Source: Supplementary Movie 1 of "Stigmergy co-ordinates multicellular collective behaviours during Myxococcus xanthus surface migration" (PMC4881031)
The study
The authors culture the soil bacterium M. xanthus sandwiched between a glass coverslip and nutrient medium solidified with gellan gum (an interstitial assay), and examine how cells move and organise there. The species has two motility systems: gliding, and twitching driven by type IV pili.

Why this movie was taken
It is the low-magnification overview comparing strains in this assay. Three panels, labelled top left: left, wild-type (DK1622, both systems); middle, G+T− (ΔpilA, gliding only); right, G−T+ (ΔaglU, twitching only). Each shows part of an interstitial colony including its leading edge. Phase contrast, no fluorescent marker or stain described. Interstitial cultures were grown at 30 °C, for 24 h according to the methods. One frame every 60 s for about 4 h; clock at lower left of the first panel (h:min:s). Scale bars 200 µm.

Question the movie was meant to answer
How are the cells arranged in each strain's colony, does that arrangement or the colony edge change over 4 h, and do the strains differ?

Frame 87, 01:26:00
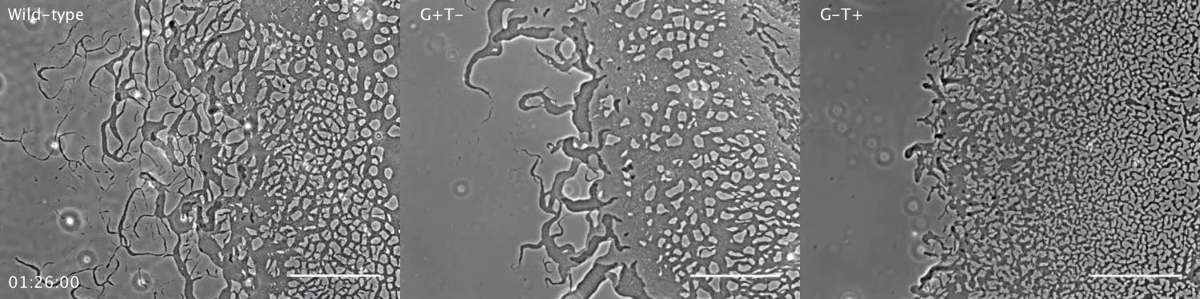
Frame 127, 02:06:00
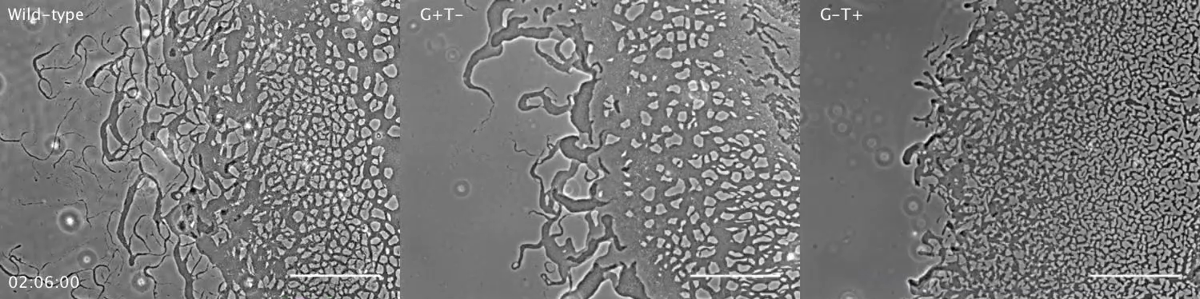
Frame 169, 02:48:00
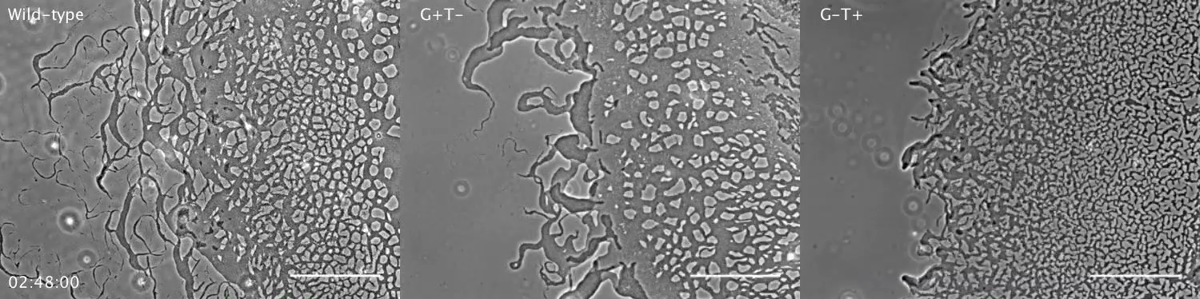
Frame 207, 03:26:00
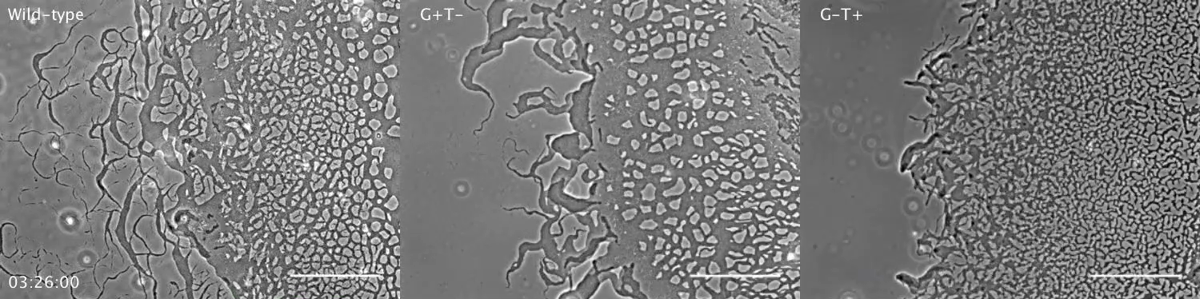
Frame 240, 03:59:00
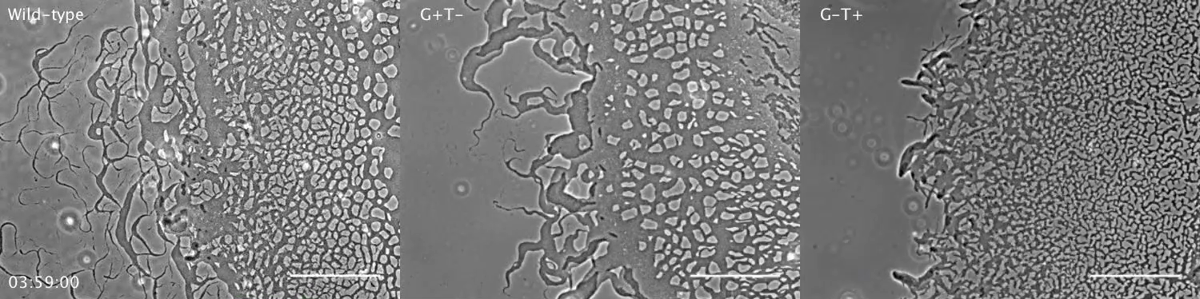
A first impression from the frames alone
Wild-type cells switch one patch between perforated mesh and continuous sheet within minutes, more than once. Seen: a wedge of small islands some 50 µm or more across filled around 03:43, reopened by 03:50 and closed again between 03:52 and 03:56, with many gaps closing almost together. Inference: a single invasion front at gliding speed seems too slow and growth is far too slow, so cells around every gap probably move a short distance together. Possible triggers are coordinated reversals, a density threshold between two states, or a changing fluid film under the gellan. A film or gellan-height change could close gaps without any signalling. I did not find this in either mutant, although twitching-only mesh turns over continuously.

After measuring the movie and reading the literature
Gaps in a gliding colony pulse every 12 minutes
In the one wild-type Myxococcus colony filmed, fed and without added prey under a coverslip, small gaps in the dense band behind the edge open and close about every 12 to 13 minutes in a pattern like crossing density waves, which was not detected at similar strength in the one colony of each single-motility mutant.

Limits first: this is one colony per strain in one movie, individual reversals and film height cannot be tested in these files, and the other movies do not show the band.

The reader saw a wild-type patch flip between sheet and perforated mesh. It did: in a patch about 50 µm wide the gap fraction runs 0.21, 0.02, 0.29, 0.04 between frames 218 and 239, at the times reported. That the gaps close almost together is not established; closures spread over about 10 min.

The patch belongs to a wider pattern. Kymographs show trains of gaps opening and closing in the wild-type dense band. The band autocorrelation dips at 7 min and returns at 13 and about 25 min, unlike the nulls. Per window, 47, 59 and 82 of 160 band tiles pass the 1% null, so half or more of tiles in most windows do not. Pass rates are about 5% in wild-type mesh and in the G+T- front, and under 2% in G-T+. Injected cycles of amplitude 0.04 were recovered in 99-100% of mutant tiles, but only 40-91% at 0.02: wild-type-sized cycling would be seen, weak cycling could be missed.

Gaps 25-28 µm apart are in antiphase, and the space-time correlation shows rays in both directions at 4-7 µm/min in every wild-type subset, with scores of 0.041-0.065 against 0.009-0.017 in mesh and mutants. These values are small and had no shuffle null. The second autocorrelation peak is negative in the first half, in the upper half and at the strictest threshold.

I favour rippling-type crossing density waves. Wavelength over period, about 4 µm/min, matches the authors' single-cell speed of 4.2 µm/min, so gliding is fast enough and no two-state switch is needed. Coordinated reversal is inferred, not seen. Focus, illumination and codec causes are unlikely, though a small panel-wide fluctuation exists. A film-height change is not excluded.

The paper calls this band 'apparently unstructured' and compresses the movie into one projection; I found no mention of waves in what I read. Ripples are well known on prey, with about 10 min period and 48-70 µm wavelength. One survey saw them only on prey and in neither single-motility strain. What is left as new is the setting: a fed, coverslip-confined colony with no added prey. Local depletion or lysis after 24 h is possible, and older fed-swarm work, recalled but unread, may anticipate it. Replicates, sparse fluorescent cells and a frz mutant would decide.

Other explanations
1. Irregular traffic bursts without reversal coupling, about 15%: fits the many non-periodic tiles and weak second peaks; fits less well the 13 and 25 min returns and two-way rays. Plain random turnover is rejected by the nulls.
2. Switching between two states or a density threshold (first reader), about 6% as driver: traces cycle repeatedly with an antiphase neighbour; a threshold may still sharpen gap edges. Not tested separately.
3. Fluid film or gellan height change, about 6%: film height not measured. Against: antiphase over 25-28 µm, gliding-speed propagation, confinement to one band. Each strain is a separate preparation, so a preparation effect is not excluded.
4. Focus, illumination or codec, about 3%: shift 0, 30-frame codec period, antiphase; a small panel-wide fluctuation does exist.
5. One closing front: R² 0.16 and 0.03, not supported. The reader's point that gliding is too slow does not hold: half a wavelength, about 26 µm, takes about 6 min at 4 µm/min.

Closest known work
Nearest opened: PMC3459850 (passages), predatory ripples on nutrient agar with E. coli prey. Same: counter-travelling density waves, about 10 min, similar wavelength, gliding-speed cells. Different: prey present; not a coverslip monolayer.
PMC8570273 (opened, passages): ripples only on Prey, none on 0.4-1.5% nutrient agar; neither A-S+ nor A+S- control rippled. Same: neither single-motility strain showed them. Different: here no prey was added.
PMC3824092 (opened, passages): proposes synchronised pacemakers between swarming cells; no such gap measurement in passages read.
PMC8468851, PMC10803039: titles and abstract openings only.
From memory, not checked: Reichenbach 1965 (rhythmic waves in swarming myxobacteria); Kaiser and Warrick 2014 (synchronised movements in fed swarms). Either could anticipate the prey-free part.
Left as new: only the setting, a fed coverslip colony without added prey, in the dense band bordering the lattice.

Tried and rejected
31-frame box detrending can produce a spectral bump and showed one in all panels, so Gaussian detrending with AR(1) and random-walk nulls was used. Single planar closing front: poor fit. Mutant blindness: a synthetic 11.5-14 min sine added to mutant tiles was recovered in 99-100% at amplitude 0.04 but only 40-91% at 0.02; this controls the tile test, not the ray test, for which no injected wave was run. G+T- tiles pass at about 5% and its upper part shows a weak shoulder at 13 min (-0.06), so weak periodicity there is not excluded. Movies 2 and 3: no usable test.

